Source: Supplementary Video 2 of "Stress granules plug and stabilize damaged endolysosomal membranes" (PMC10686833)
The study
The authors damage the membranes of endolysosomes in human cells, mainly macrophages derived from induced pluripotent stem cells (iPSDMs), and ask how stress granules, which are RNA-protein condensates, relate to that damage. They also use artificial vesicles, simulations and infection with Mycobacterium tuberculosis.

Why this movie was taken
It is one of two overview recordings of iPSDMs treated with 1 mM LLOMe, a compound that forms a membrane-disrupting polymer in lysosomes. Magenta is G3BP1-GFP, an RNA-binding stress granule protein. Green is GAL-3-RFP (galectin-3), a cytosolic lectin that binds lysosomal glycans exposed only after membrane damage. Single panel, live superresolution imaging at 37 °C; each frame is a maximum intensity projection of a z-stack. Frames are 20 s apart, 51 frames, so about 17 min. Scale bar 10 µm. No clock is printed; the related figure is described as after 2 min of LLOMe, but the exact start time of this file is not stated.

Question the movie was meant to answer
Do the G3BP1 and GAL-3 signals change over time in LLOMe-treated macrophages, and how are they positioned relative to each other?

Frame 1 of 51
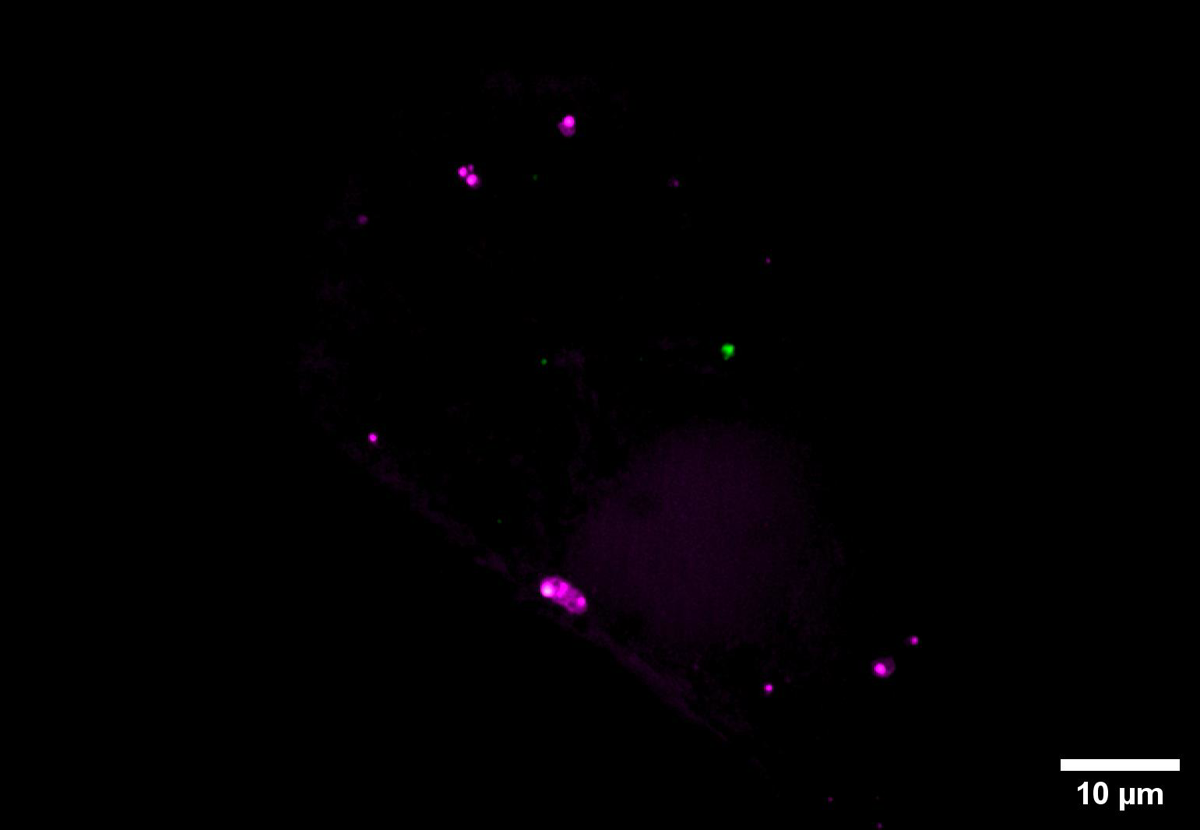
This is a human macrophage whose endolysosomes, the acidic compartments in which it digests what it engulfs, are being challenged with LLOMe. In lysosomes, cathepsin C is known to convert LLOMe into a membrane-disrupting polymer. A breach exposes glycans that normally face the lumen, and cytosolic galectin-3 binds them, so GAL-3 puncta mark damaged organelles. G3BP1 is normally dispersed in the cytosol; when untranslated mRNA accumulates, it binds the RNA and condenses with it into stress granules. The movie asks whether these condensates appear as damage proceeds, and whether they form at the damaged membranes or elsewhere.

At this point damage looks sparse: GAL-3 marks one clear spot about 1 µm across and a few faint dots. Most G3BP1 still appears dispersed, as a weak haze along the cell margin and over a broad rounded region that is probably the nucleus or the thick cell body. Several bright G3BP1 bodies already exist, mostly peripheral, and none overlaps GAL-3. The largest holds several dense cores in a dimmer envelope, so it may be material inside a vesicle rather than a typical stress granule. Because the start time is unknown, these bodies cannot be assigned to LLOMe.

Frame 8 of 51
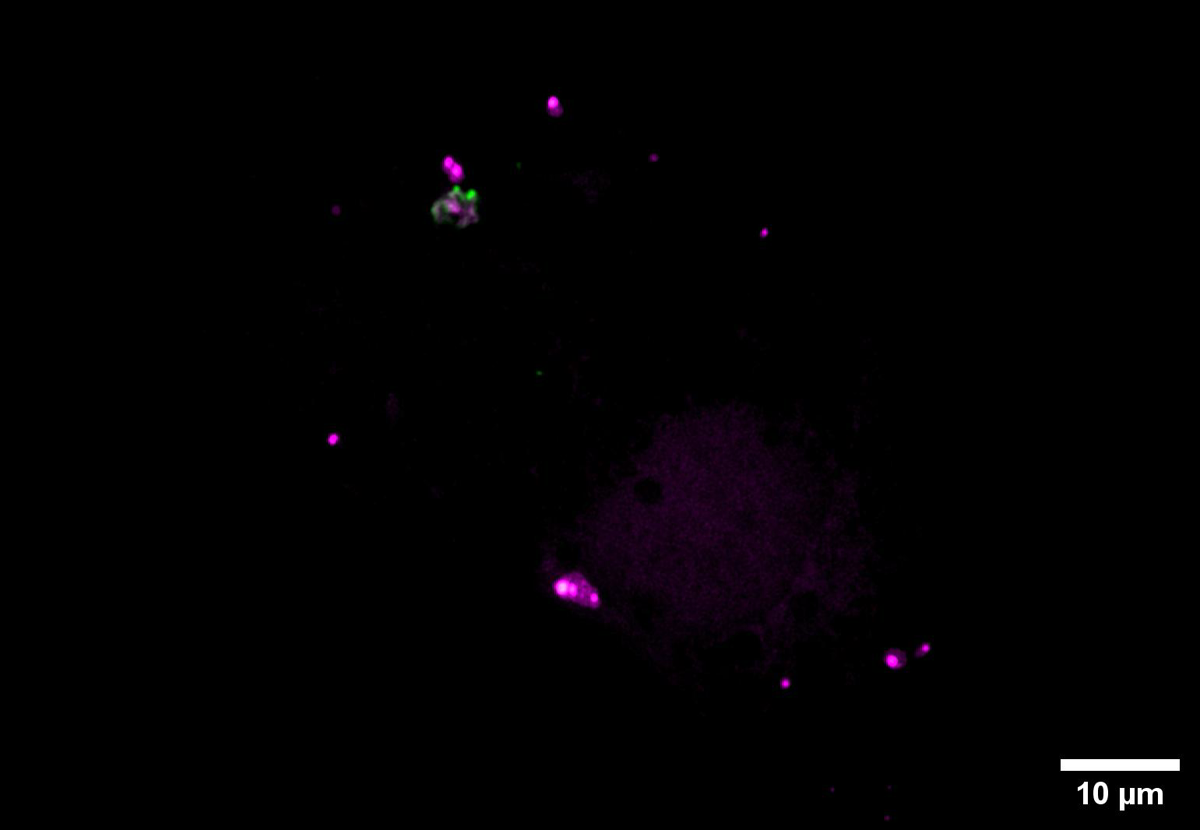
Endolysosomal damage now erupts at one site, and G3BP1 gathers there with it. Near the cell periphery, beside the older G3BP1 doublet, two compact GAL-3 puncta and a dim G3BP1 patch appear between one frame and the next, about 2 min into the file. At first they do not coincide: the patch sits about 1.6 µm from the nearer punctum and carries almost no GAL-3. Within 20 s more they belong to one labelled area roughly 4 µm across, GAL-3 outlining curved segments and now covering the G3BP1 patch, which brightens. The puncta may mark small breaches or attached vesicles, after which GAL-3 reaches newly exposed glycans on several clustered organelles or one large, collapsing one. At the patch itself G3BP1 is therefore visible before much GAL-3, but across the site both signals arrive within one sampling step, so their order is unresolved, and projection could overstate their contact. Cytosolic G3BP1 probably condenses locally, since the older bodies persist without visibly feeding the cluster.

The original GAL-3 spot fades within the first 80 s without gaining G3BP1; that organelle may have been cleared or left the imaged volume. Rounded gaps in the G3BP1 haze become clearer, probably vacuoles that exclude cytosol.

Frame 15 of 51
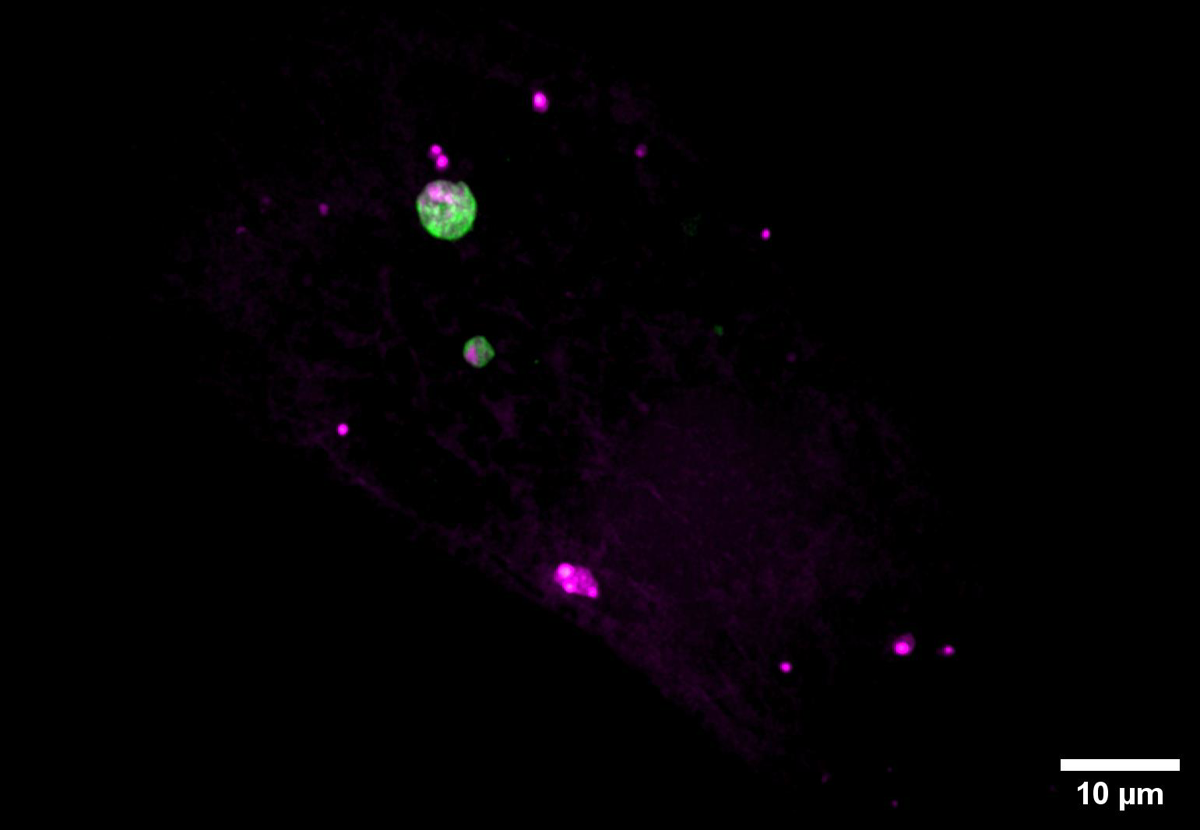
Galectin-3 now engulfs the injured compartment, which proves to be one round organelle about 5 µm across, so my earlier suggestion of a cluster or collapse looks wrong. GAL-3 spreads from the side where damage first showed to the opposite side within about 40 s, then mainly intensifies, as if cytosol entered through a local breach and GAL-3 progressively reached luminal glycans. G3BP1 does not spread equally: weak signal extends over the organelle, but it stays strongest toward the original side, next to the older doublet. That fits condensation near the breach, though the projection cannot show which side of the membrane it occupies.

By about 4 min, a second, 2.5 µm organelle carries GAL-3 with an off-centre G3BP1 patch. It appears fully formed in one step. In that same step a GAL-3 spot reappears almost exactly where the original one was lost, so that first organelle had more likely left the imaged depth than been cleared, and the second organelle may likewise have come into view already damaged. Fainter GAL-3 spots lack obvious G3BP1, so the pairing is not universal. The older G3BP1 bodies persist without obvious GAL-3.

The peripheral G3BP1 meshwork that becomes visible over the next 40 s probably reflects a further focal shift.

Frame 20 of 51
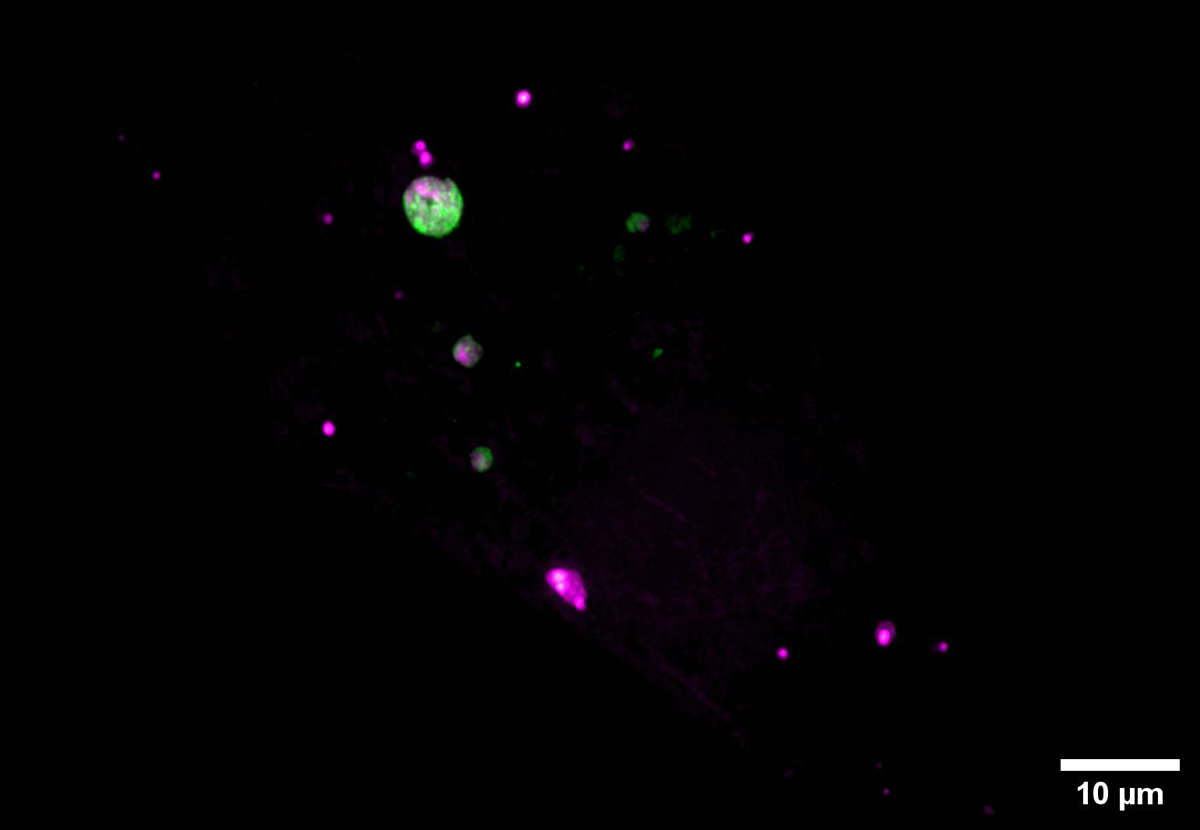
Damage is now spreading to more endolysosomes, and G3BP1 accompanies it at some of them. At about 6 min, a roughly 2 µm organelle between the second injured one and the large G3BP1 body acquires both proteins within one sampling step. Its GAL-3 then strengthens over the next 20 s, consistent with continued binding to exposed glycans, but which protein arrived first remains unresolved. Across the cell, GAL-3 gradually marks a faint group of organelles, one with an off-centre G3BP1 patch. The neighbours and compact GAL-3 dots lack obvious G3BP1, perhaps because their breaches are smaller or newer, or G3BP1 there is too dim to detect.

The second organelle becomes richer in G3BP1, whereas the large one keeps its lopsided pattern and size, showing no visible clearance.

Dispersed G3BP1 dims widely while most older bodies stay bright. Condensation could deplete it, but these small patches seem unlikely to explain so broad a loss; focal drift or bleaching may contribute.

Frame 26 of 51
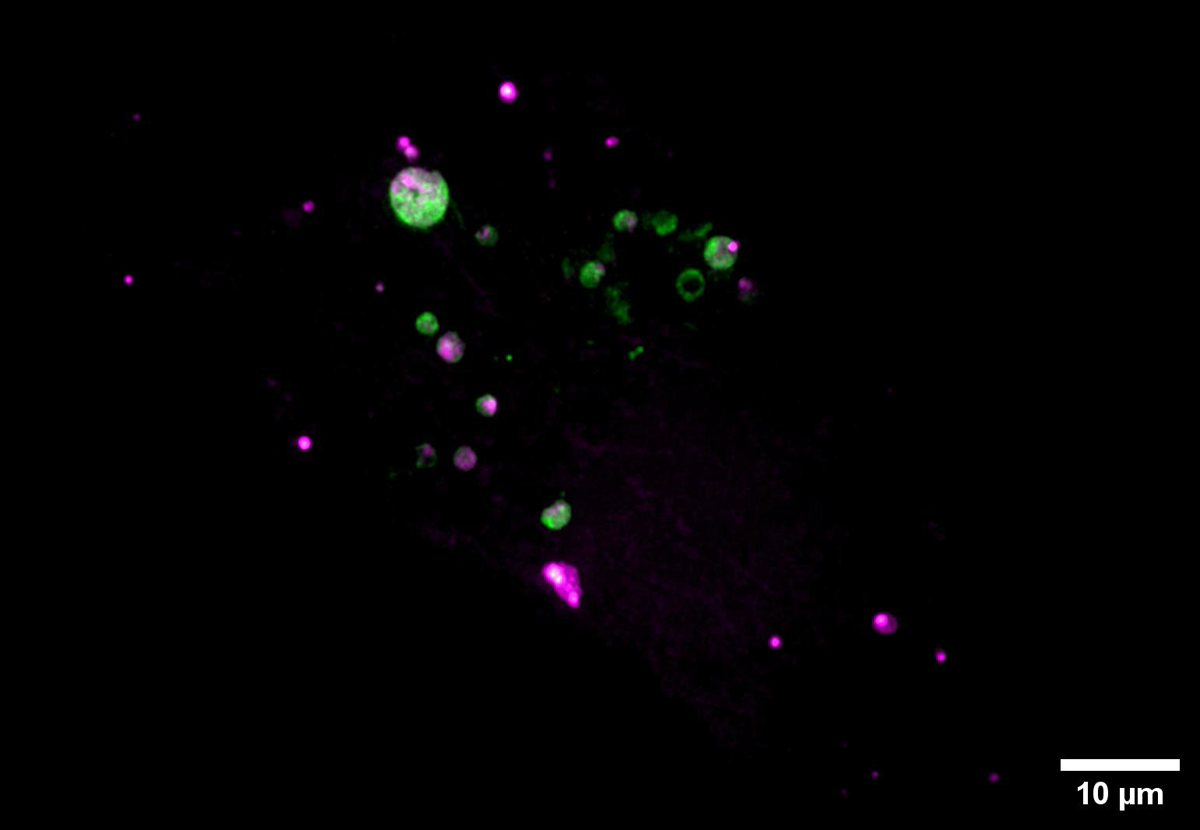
Damage now reaches many endolysosomes in quick succession, mostly on the large organelle's side of the cell. At about 8 min, two more compartments acquire GAL-3 and off-centre G3BP1 together within one 20 s step, so G3BP1 condensation is probably closely coupled to membrane rupture. It is not obligatory: on one vesicle GAL-3 grows from an arc into a closed ring within 40 s, as if it spread around the membrane from one entry point, yet G3BP1 stays undetectable for over a minute. The GAL-3-rich organelle beside the second injured one lies in between, carrying weak, diffuse G3BP1 from the time it ruptures. Recruitment is therefore graded rather than all-or-none, and breach size or local RNA supply may set how much G3BP1 arrives.

Near the ring, a compact G3BP1 spot appears at about 7.3 min with only a trace of GAL-3, and brightens over the next 40 s while GAL-3 stays faint. G3BP1 may here be condensing before many glycans are accessible.

On the third injured organelle GAL-3 falls by nearly half while G3BP1 rises, so the signals can diverge after arrival; membrane repair is possible but unproven.

One older G3BP1 body now abuts a newly GAL-3-positive organelle, and stays with it as GAL-3 builds up. The large organelle keeps its size, with no sign of clearance.

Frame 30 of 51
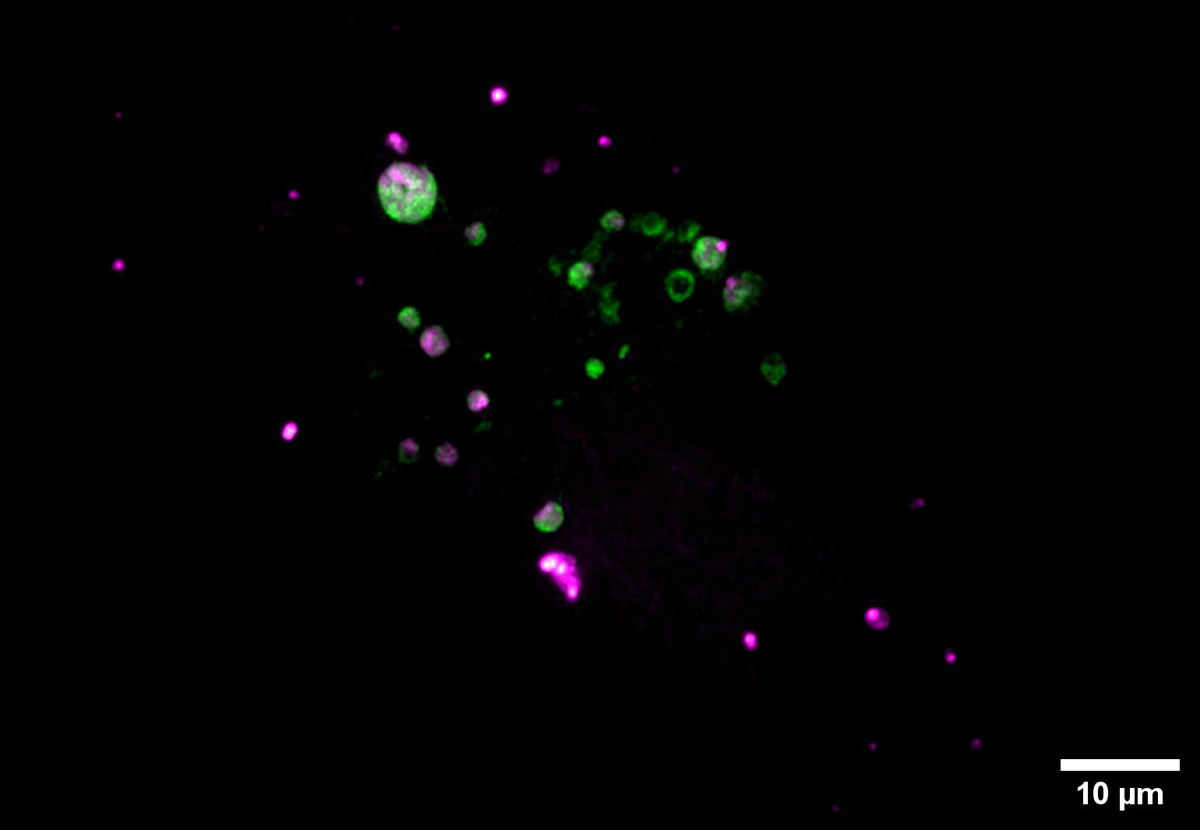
Endolysosomes keep rupturing, and one of them now offers a clue about order. Beside the GAL-3 ring, an organelle that carried a clear G3BP1 patch but only faint GAL-3 at about 8 min gains GAL-3 steadily over the next 80 s, until it covers about 3 µm, while G3BP1 stays at one edge. G3BP1 may therefore condense at an early, small breach before many glycans become accessible. Faint GAL-3 was already there, however, so detection limits could produce the same sequence.

The opposite pattern also recurs: a compact organelle near the cell centre acquires GAL-3 within one 20 s step and brightens without detectable G3BP1, and another GAL-3-only organelle becomes clear by the end. The closed ring still lacks G3BP1 and keeps a dark centre, so galectin binding alone does not seem sufficient to recruit condensates.

The third injured organelle does not regain GAL-3, while a neighbour becomes richer in G3BP1. The large organelle keeps its size and lopsided G3BP1, consistent with a persistent condensate.

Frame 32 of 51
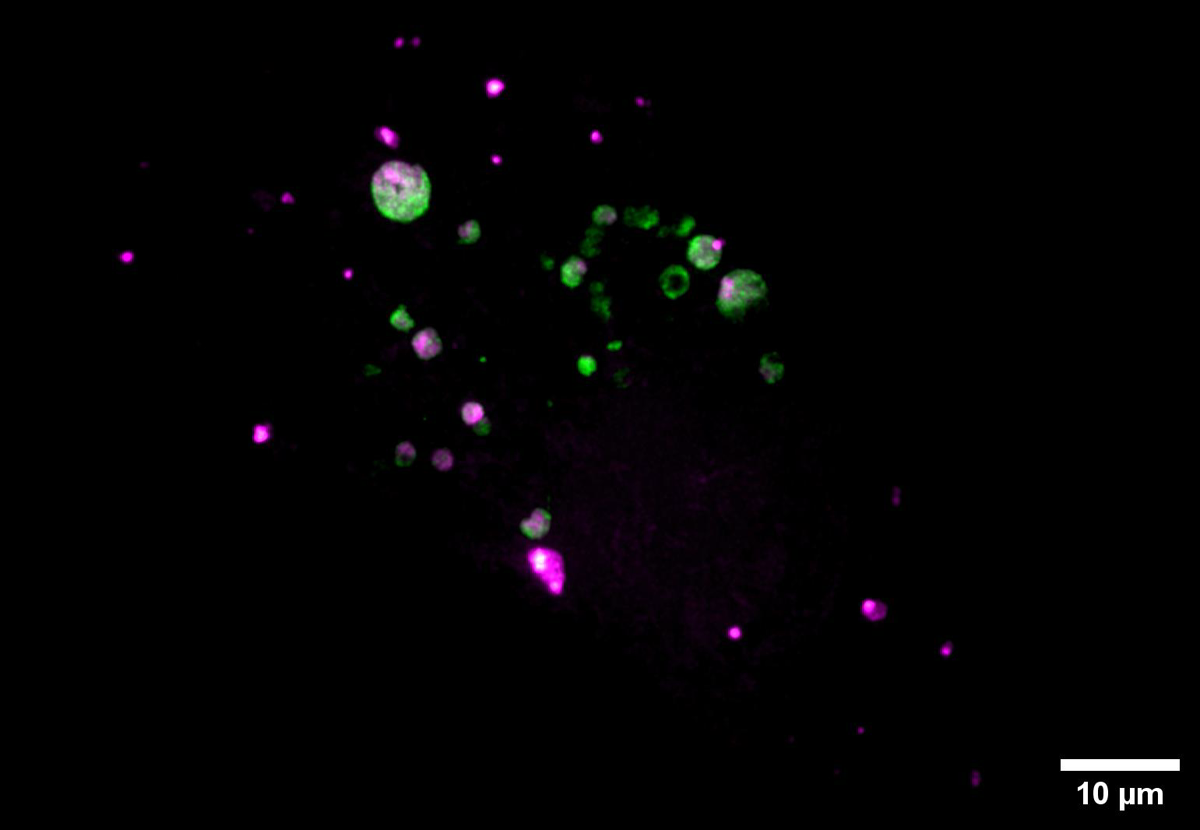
Injury is now deepening at endolysosomes that were already damaged more than it is reaching new ones. Beside the GAL-3 ring, the organelle with edge-bound G3BP1 keeps gaining GAL-3 over these 40 s. Its labelled profile fills out from a ragged 3 µm or so to a rounder 4 µm, while G3BP1 broadens but stays on the side facing the ring. The organelle has probably exposed more glycan around a persistent condensate; swelling or a change in focus could also widen the profile.

The organelle near the cell margin that had GAL-3 alone shows the opposite order: it now gains a weak, one-sided G3BP1 patch within 20 to 40 s of its GAL-3. G3BP1 can therefore follow glycan exposure as well as accompany it.

Next to the largest G3BP1 body, an injured organelle becomes notched and G3BP1 occupies more of its profile, leaving GAL-3 mainly along parts of the margin. A condensate may be spreading against or indenting it, but rotation could look the same.

A faint GAL-3 compartment without clear G3BP1 fills out, and a neighbouring G3BP1-rich organelle moves about 1 µm to abut it, showing that apparent pairing can arise by movement as well as by recruitment. The closed ring still lacks detectable G3BP1.

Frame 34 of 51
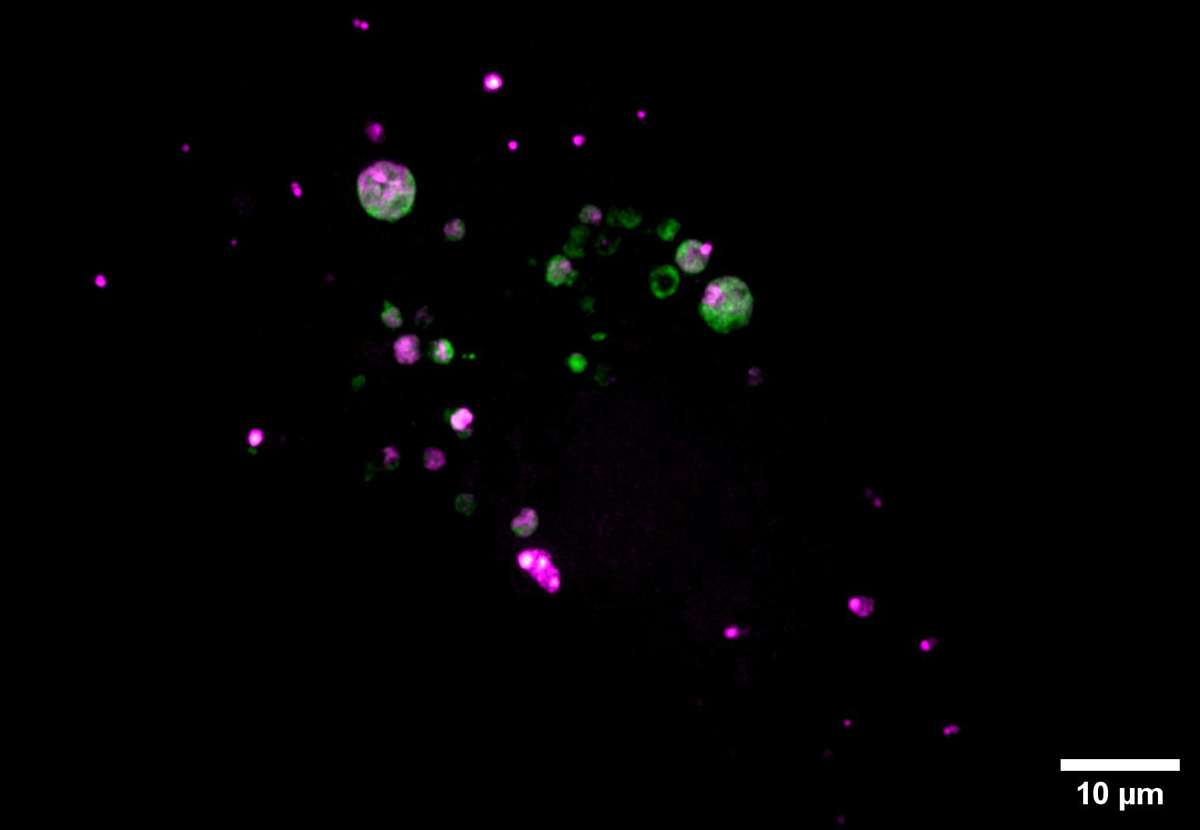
Rupture probably reaches a fresh endolysosome, and G3BP1 again arrives with it. Beside the G3BP1-rich second injured organelle, a compartment acquires GAL-3 and a G3BP1 patch within one 20 s step, at about 10.7 min. Over the next 20 s its GAL-3 brightens into a rounded 2 µm profile around the condensate. Its neighbour stays visible throughout, so a new breach seems likelier than a focal shift, although dispersed G3BP1 dims sharply in the same step. Two or three fainter compartments also appear, some with traces of G3BP1.

The organelle beside the GAL-3 ring becomes rounder and fuller, approaching 5 µm, while its brightest G3BP1 stays compact on one side, so glycan exposure probably spreads further than the condensate. The organelle near the margin, where G3BP1 followed GAL-3, loses most GAL-3 within 40 s but keeps its G3BP1.

On the large organelle GAL-3 dims by about a quarter across its whole profile, while G3BP1 hardly changes and remains lopsided. G3BP1 looks more extensive mainly because less GAL-3 overlies it. Several other early-damaged organelles lose GAL-3 at the same time, so the cause is probably shared, such as focus, bleaching or lectin release, rather than this condensate. The ring still lacks detectable G3BP1.

